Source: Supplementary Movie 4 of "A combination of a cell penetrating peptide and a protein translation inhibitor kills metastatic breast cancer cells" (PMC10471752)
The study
The authors apply NAF-1 44-67, a cell penetrating peptide derived from the human mitochondrial/ER membrane protein NAF-1 (CISD2), to cultured human breast cell lines, alone or with the protein synthesis inhibitor cycloheximide, and follow the cells by live imaging.

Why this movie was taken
It is the peptide-only condition for MDA-MB-157, a metastatic breast cancer line; companion movies show the same line with cycloheximide alone and with both. Cells received 15 µM peptide in medium containing propidium iodide (PI), a dye that is kept out of cells with intact membranes and stains those whose membranes have failed; it is used here as the marker of cell death. Single panel: transmitted light (phase contrast according to the methods) in grey, PI in red/orange. Imaged on a BioTek Lionheart FX at 37 °C, 5% CO2. The printed clock (h:min:s) runs from 0:00:00 to about 19:52. Scale bar 100 µm.

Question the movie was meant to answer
What happens to the shape, behaviour and PI staining of MDA-MB-157 cells over time with the peptide alone?

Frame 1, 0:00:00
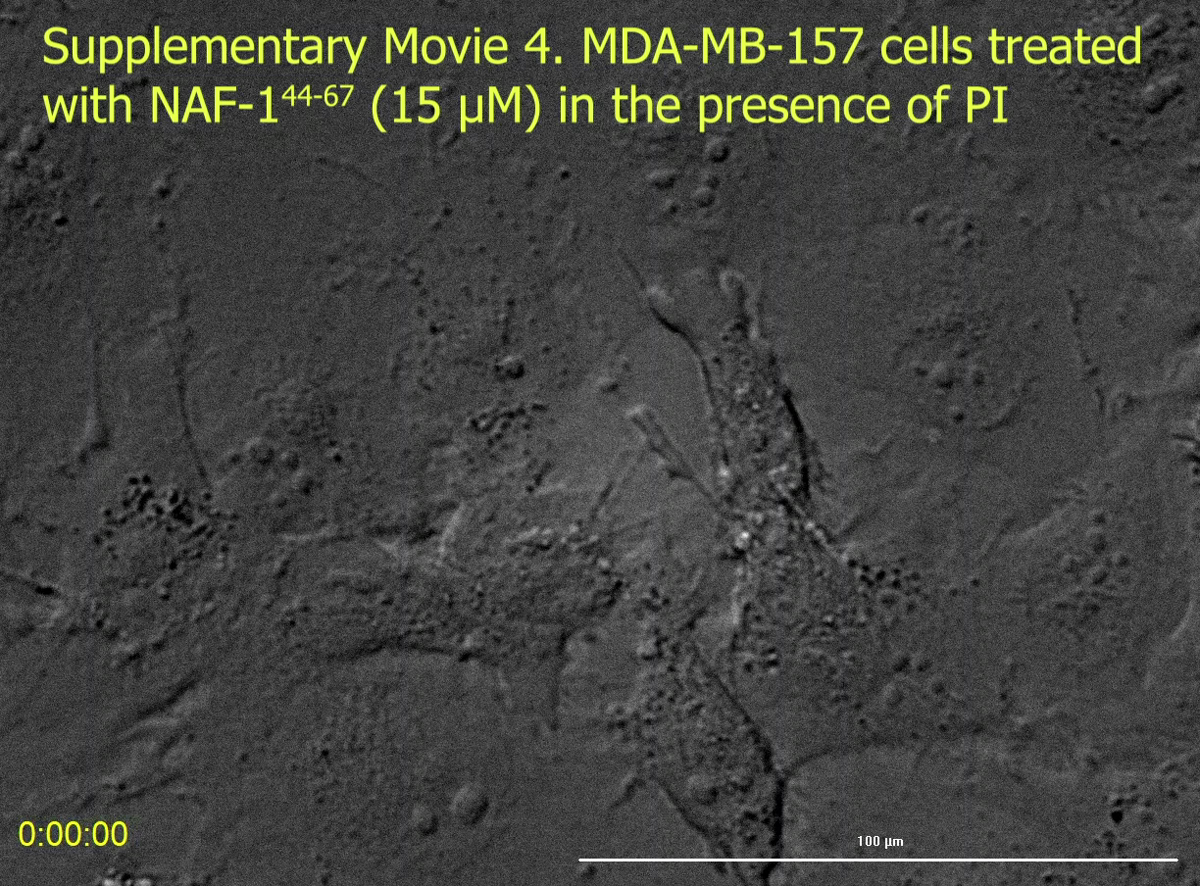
MDA-MB-157 cells are adherent, mesenchymal-like breast cancer cells that hold their shape by pulling on the substrate through actin and adhesions, while an intact plasma membrane maintains their ion gradients and keeps PI out. NAF-1 (CISD2), the peptide's parent, is an iron-sulfur protein of the outer mitochondrial and ER membranes, linked in other work to iron, redox and calcium balance and to autophagy. The experiment asks whether a short segment of it, able to enter cells, disturbs this state on its own. PI reports only the moment the barrier fails, when it reaches nucleic acids and fluoresces, so shape and motility must reveal any earlier stress.

At clock zero the cells are attached and their membranes appear intact, since no PI signal is visible anywhere. Most are spread so thinly that their borders are hard to trace; round bodies clustered within some of them are probably nucleoli, and the dark granules gathered in patches are probably lysosomes, lipid droplets or other vesicles. A few thicker, elongated cells near the centre meet or overlap and extend tapering processes, consistent with motile cells under tension. Granules alone do not indicate peptide damage, because there is no untreated or earlier frame here for comparison.

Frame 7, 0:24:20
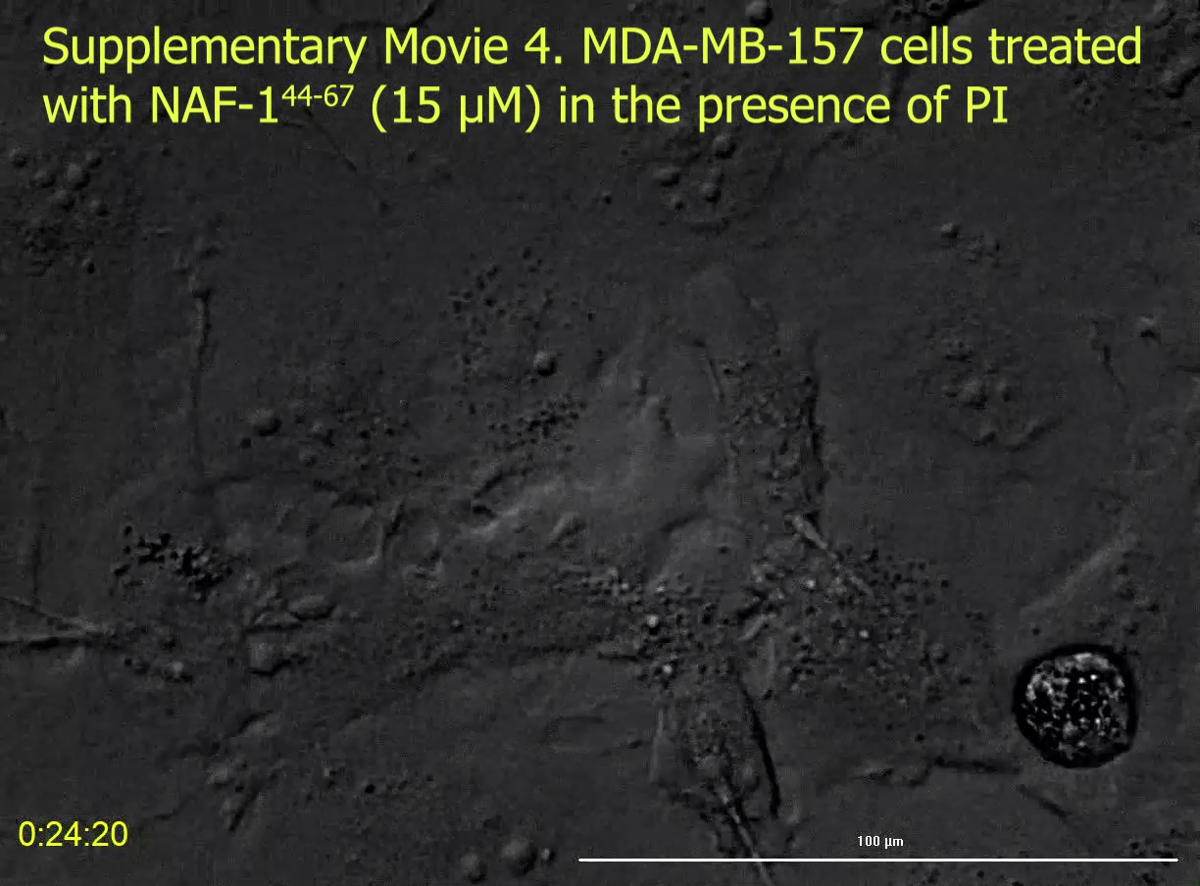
The resident cells are still actively remodelling their actin, so 24 minutes of peptide has not stopped their motility or visibly breached their membranes. The central cell on the left pushes a broad, thin lamella with curved ruffles into the gap toward the upper elongated cell, while its pointed lower margin smooths out. This fits branched actin assembly driving protrusion as adhesions elsewhere release, work that requires ATP. The lower central cell shortens into a plumper body, then looks flatter and longer again; such reversible contraction is more like normal actomyosin activity than collapse. Some of the lost relief may come from focus changes.

The compact, granular sphere, about 20 µm across, is probably a loose cell that drifted in and settled: it is first seen whole at 0:19:29, with no local cell rounding up beforehand. It could be dying or mitotic, but its shape cannot tell us which. It shows no clear PI signal, nor do the spread cells, so membrane failure is not yet evident.

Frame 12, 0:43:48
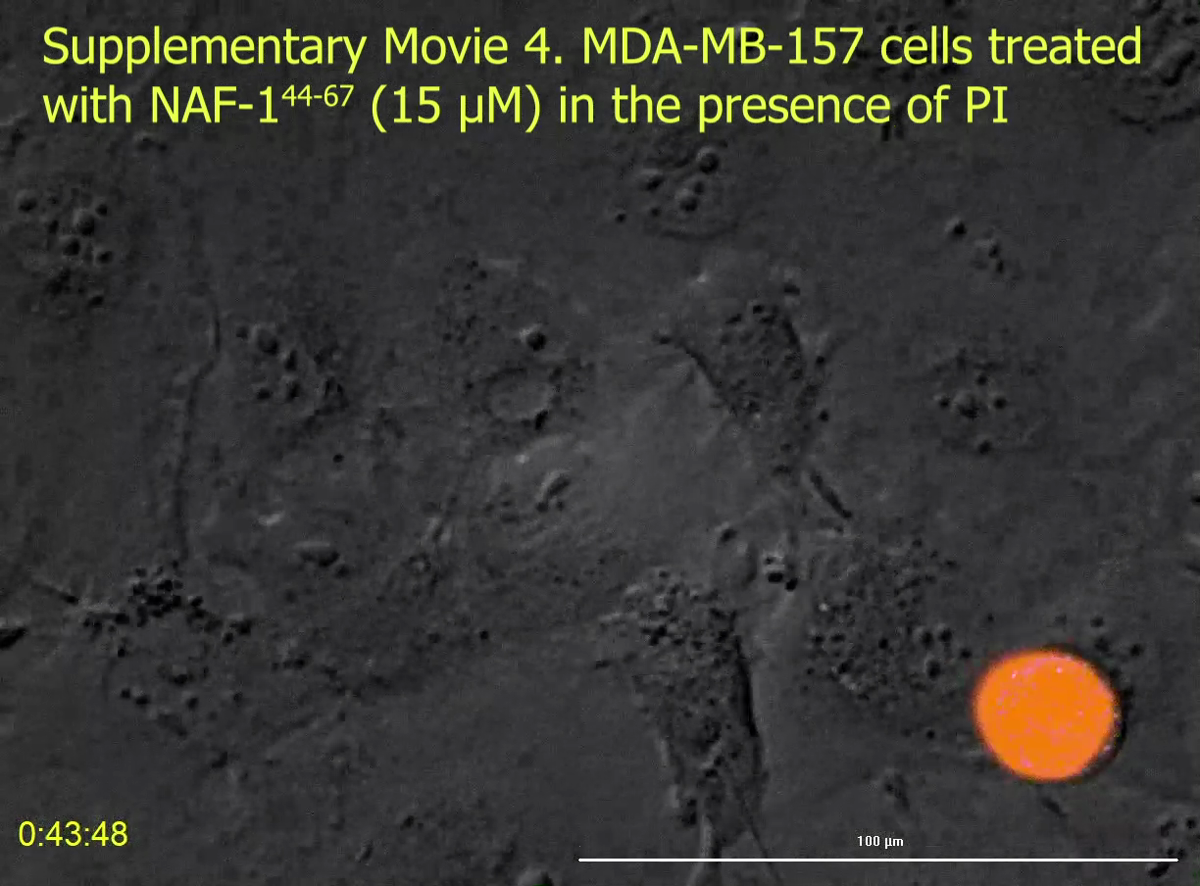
The rounded cell loses its membrane barrier, the first PI-reported death here. It still excludes PI at 0:34:04. By 0:38:56 PI marks a two-lobed internal mass, probably DNA in a lobed or fragmenting nucleus, and by 0:43:48 the whole sphere fluoresces. PI probably reaches DNA first, then also binds cytoplasmic RNA as more dye enters, although saturation and glow would hide any remaining nuclear contrast. The sphere also looks wider, about 24 µm against 20 µm, which may be osmotic swelling or partly glow. This settles the earlier question in favour of a dying cell, but since it arrived already rounded, it cannot show whether the peptide caused the breach or finished off a failing cell.

The attached cells stay PI-negative and keep remodelling. The upper elongated cell shortens into a taut wedge and shortens its tail, while the lower central cell becomes a thicker, sharper-edged column. Both fit actomyosin contraction, so this could be ordinary motility or early stress.

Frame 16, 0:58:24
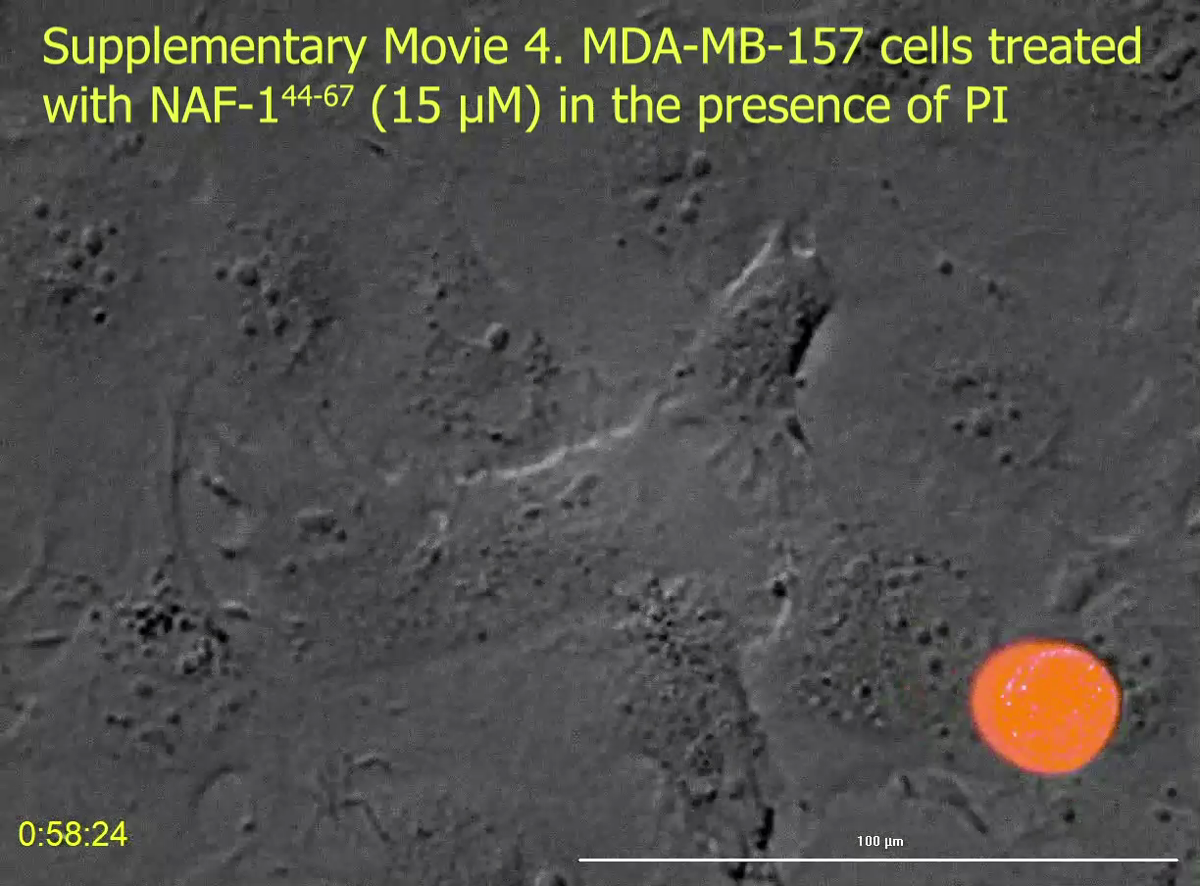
The attached cells are still running cycles of protrusion and contraction, so nearly an hour of peptide has not shut down the actin machinery or the energy supply it needs. The upper wedge-shaped cell pushes out a rounded lamella at its top by 0:48:40 and keeps it at 0:53:32. By 0:58:24 it has pulled into a compact, pointed body with thick margins, with fine radiating strands at its lower end that are probably retraction fibres or small protrusions. The neighbour to its left raises a ridge about 30 µm long along its lamella, reaching toward that cell, probably a ruffle where the two margins meet, though a contrast shift may exaggerate it.

The lower central cell spreads back out from its thick column, so that contraction was reversible, which favours ordinary motility over early collapse.

The dead sphere stays fully PI-stained without clear further swelling, so most of its enlargement was over by 0:43:48. No attached cell shows PI: membrane failure has not spread.

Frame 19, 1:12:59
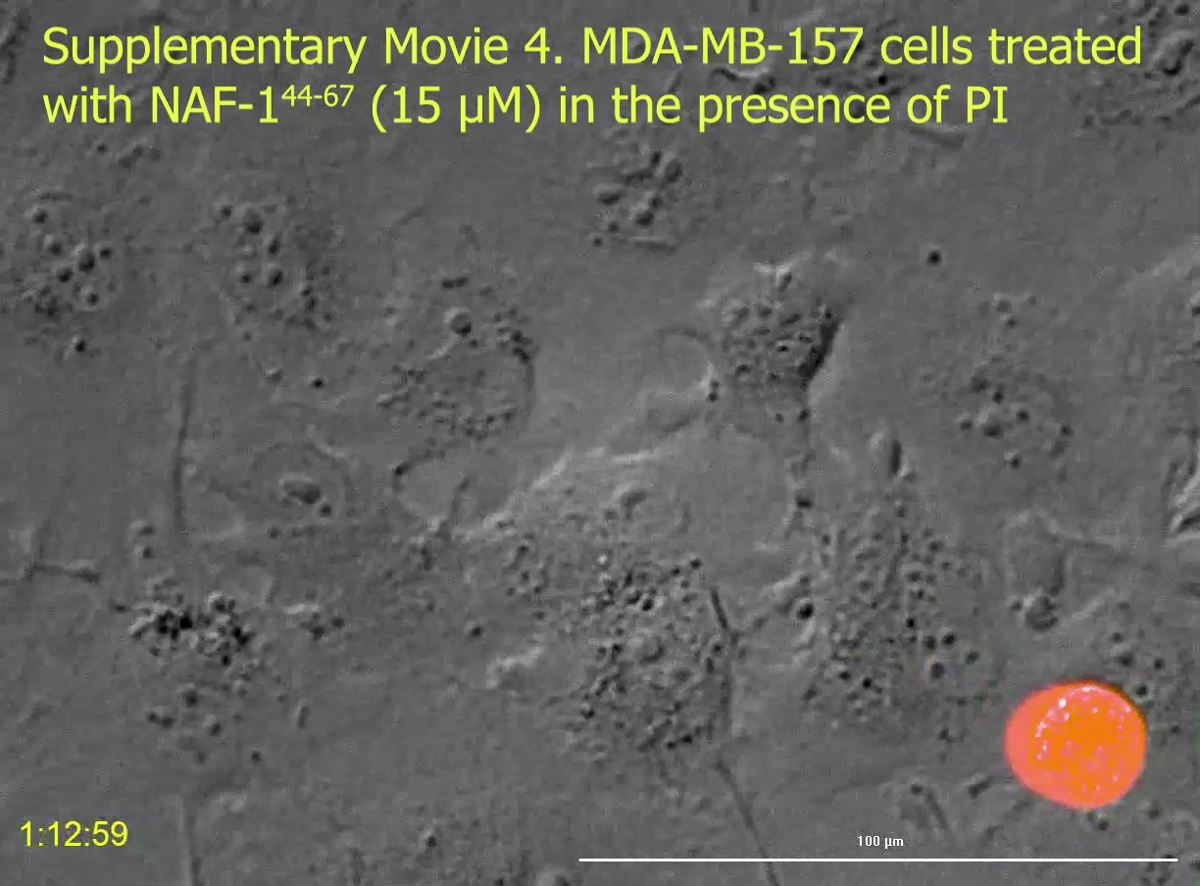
The attached cells keep moving, and the lower central cell now goes through what looks like a full rear retraction. Its column-shaped body rounds up into a broader granular mass by 1:08:07, leaving its former lower end as a thin, straight fibre still anchored at 1:12:59. Actomyosin probably pulled the body in faster than the rear adhesions could release. The crowded granules may simply be packed into a thicker cell, and sharper focus may add to the effect, so they are not evidence of vacuolation.

The upper cell becomes a spindle by 1:03:16, then a compact body. By 1:12:59 it has a rounded lamella on its left and a long, beaded tail, so it contracts while still extending membrane. Rounded bulges above the dead sphere grow and shrink within minutes, probably ruffles or blebs, which could be an early stress sign.

The dead sphere drifts about 8 µm while its neighbours hold position, confirming that it is only loosely attached. No attached cell takes up PI.

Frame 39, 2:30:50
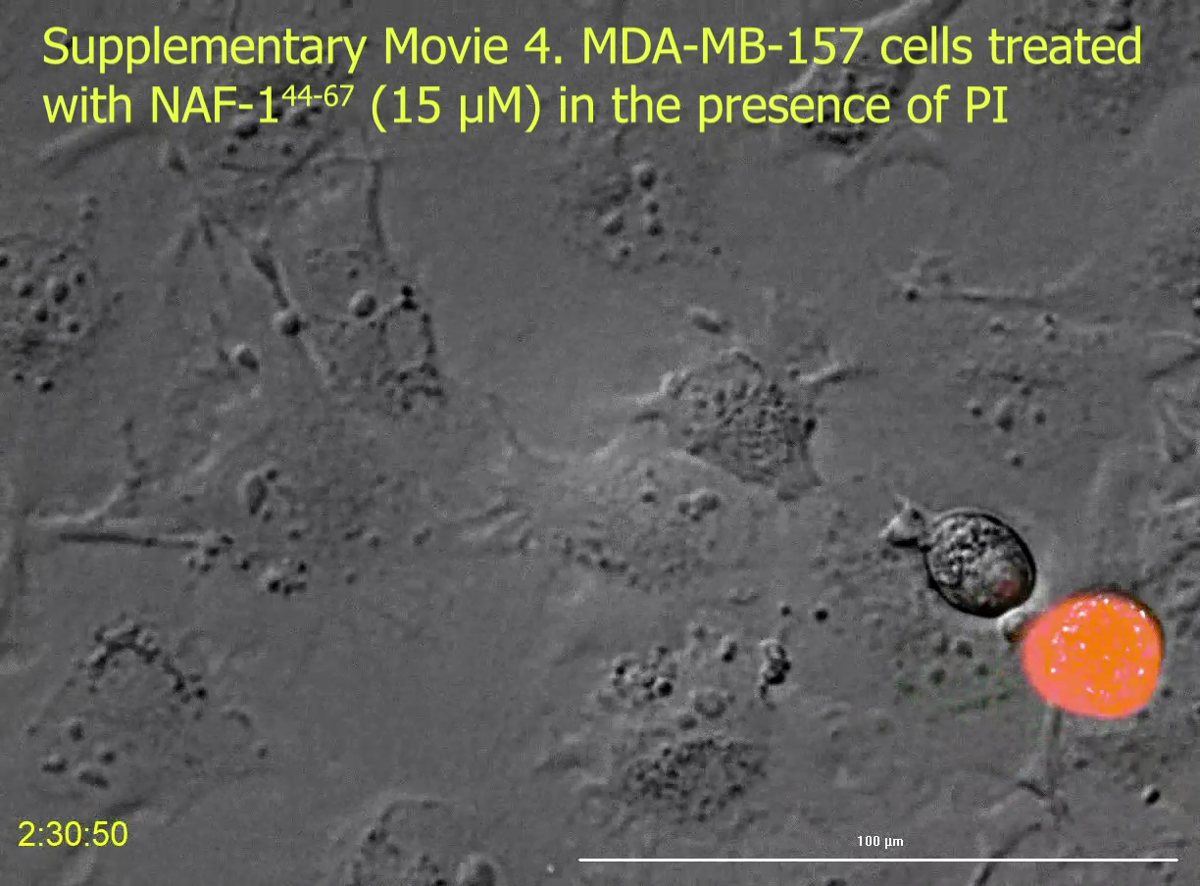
A second cell is now dying, and its blebbing comes before its membrane leaks. At 1:37:18 the granular cell beside the dead sphere is still broad and PI-negative. Small blebs break out along its upper margin at 1:42:10, a bubbling body stands there by 1:47:02, and by 2:01:38 it is compact, densely knobbly and refractile. It is probably that cell rounded up: the granule field shrinks toward the body, strands still link the two at 1:56:46, and the field is gone by 2:06:30. A settling cell remains possible, but is less likely.

Strong actomyosin contraction probably drove the blebs as cortex detached from membrane, which fits apoptosis but does not prove it. By 2:21:05 most blebs are gone, leaving a smooth oval with bulges at its ends. It then widens from about 15 to 18 µm, suggesting failing volume control. A faint internal PI patch is clearer by 2:30:50, probably early entry, although glow from the adjacent dead cell could contribute.

The upper central cell still ruffles and has shifted about 16 µm. It and the other spread cells remain PI-negative, so death is asynchronous.

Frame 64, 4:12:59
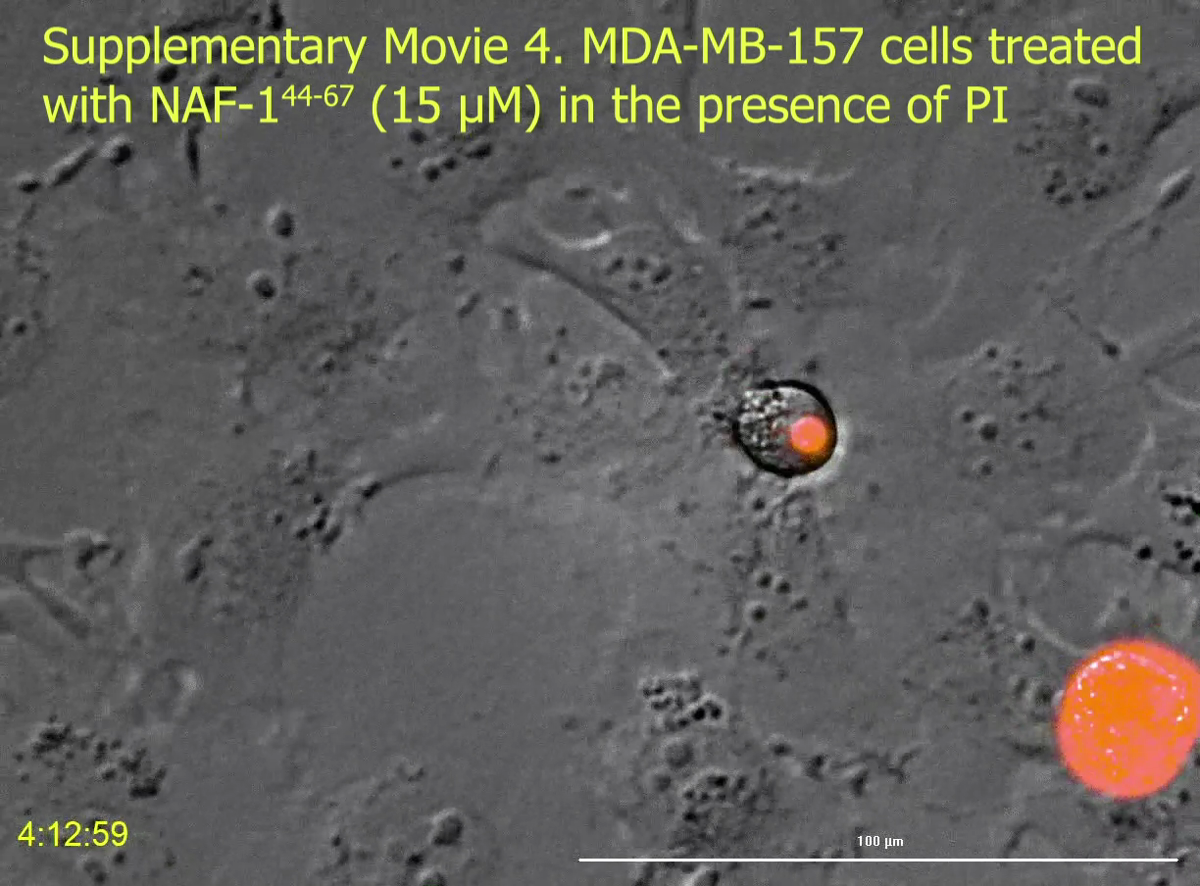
The second dying cell is now losing its membrane barrier, far more slowly than the first. PI was a trace at 2:30:50, but over about 100 minutes it brightens into a compact spot 7-8 µm across, while the granular cytoplasm stays largely dark. This confirms that the earlier faint patch was real dye entry. The spot is probably a condensed nucleus. Slow entry suggests a partial leak, as in late apoptosis, whereas the first cell filled throughout within about ten minutes. A small PI-positive fragment beside its blebs at 3:38:55, faint by 3:58:22, is probably shed nuclear debris.

The dying body shifts about 40 µm, roughly 8 µm of it field drift, while the first corpse moves the other way. The upper central cell is probably drawing it along: a fine strand joins that cell to the body's bleb cluster by 2:45:26, and the cluster abuts its granular body by about 3:20. That cell then flattens, elongates and moves about 25 µm in broadly the same direction, with the dying body still pressed to its end, so it remains motile and PI-negative. A spread neighbour with visible nucleoli also lies beneath the body; it was already beside the granular cell before blebbing began, so it is probably separate and does not argue against that cell having rounded up.

The first corpse becomes rounder and perhaps larger, though glow limits that reading. The other spread cells still exclude PI.

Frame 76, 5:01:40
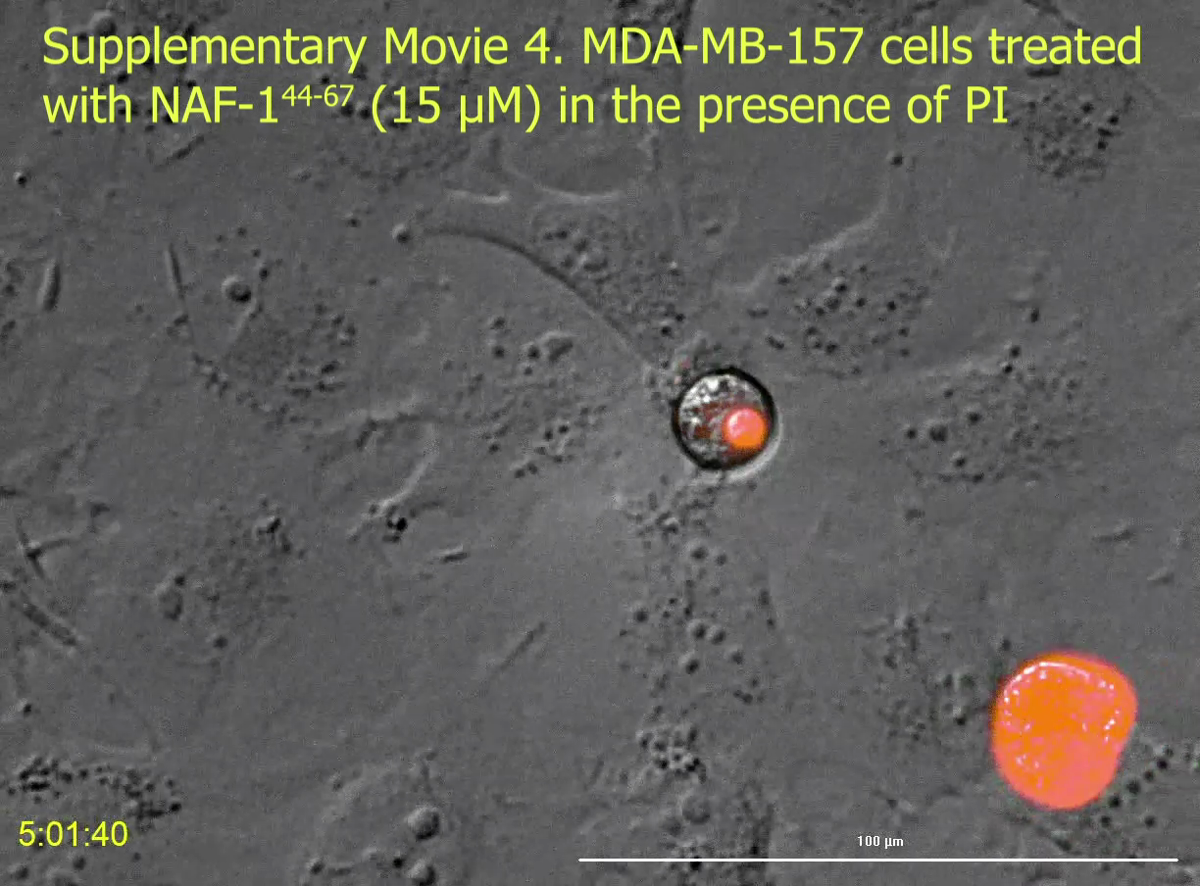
The second dying cell is rounding off as its membrane leak slowly worsens. Its knobbly, blebbed side smooths until it is nearly a sphere by 5:01:40, probably because the cortex no longer supports blebs, though some may have been shed. Its diameter stays near 17 µm, so this is not overt swelling or bursting. PI remains concentrated in the compact, probably condensed nucleus, but weak signal now also appears in the granular cytoplasm. That fits dye reaching RNA or released DNA, and the gradual loss of barrier proposed earlier. A faint PI-positive fragment at its edge is probably debris.

The first corpse loses its round outline and becomes dented without clear shrinkage, as expected of a limp body deformed by its surroundings. Both corpses move about 10 µm in the same direction, probably carried by neighbours, although a small field shift contributes.

The attached cells still exclude PI. Ruffles near the first corpse form and vanish within minutes, and the upper central cell extends its long process, so actin-driven motility survives five hours of peptide. Several cells border the second body, but none visibly engulfs it.

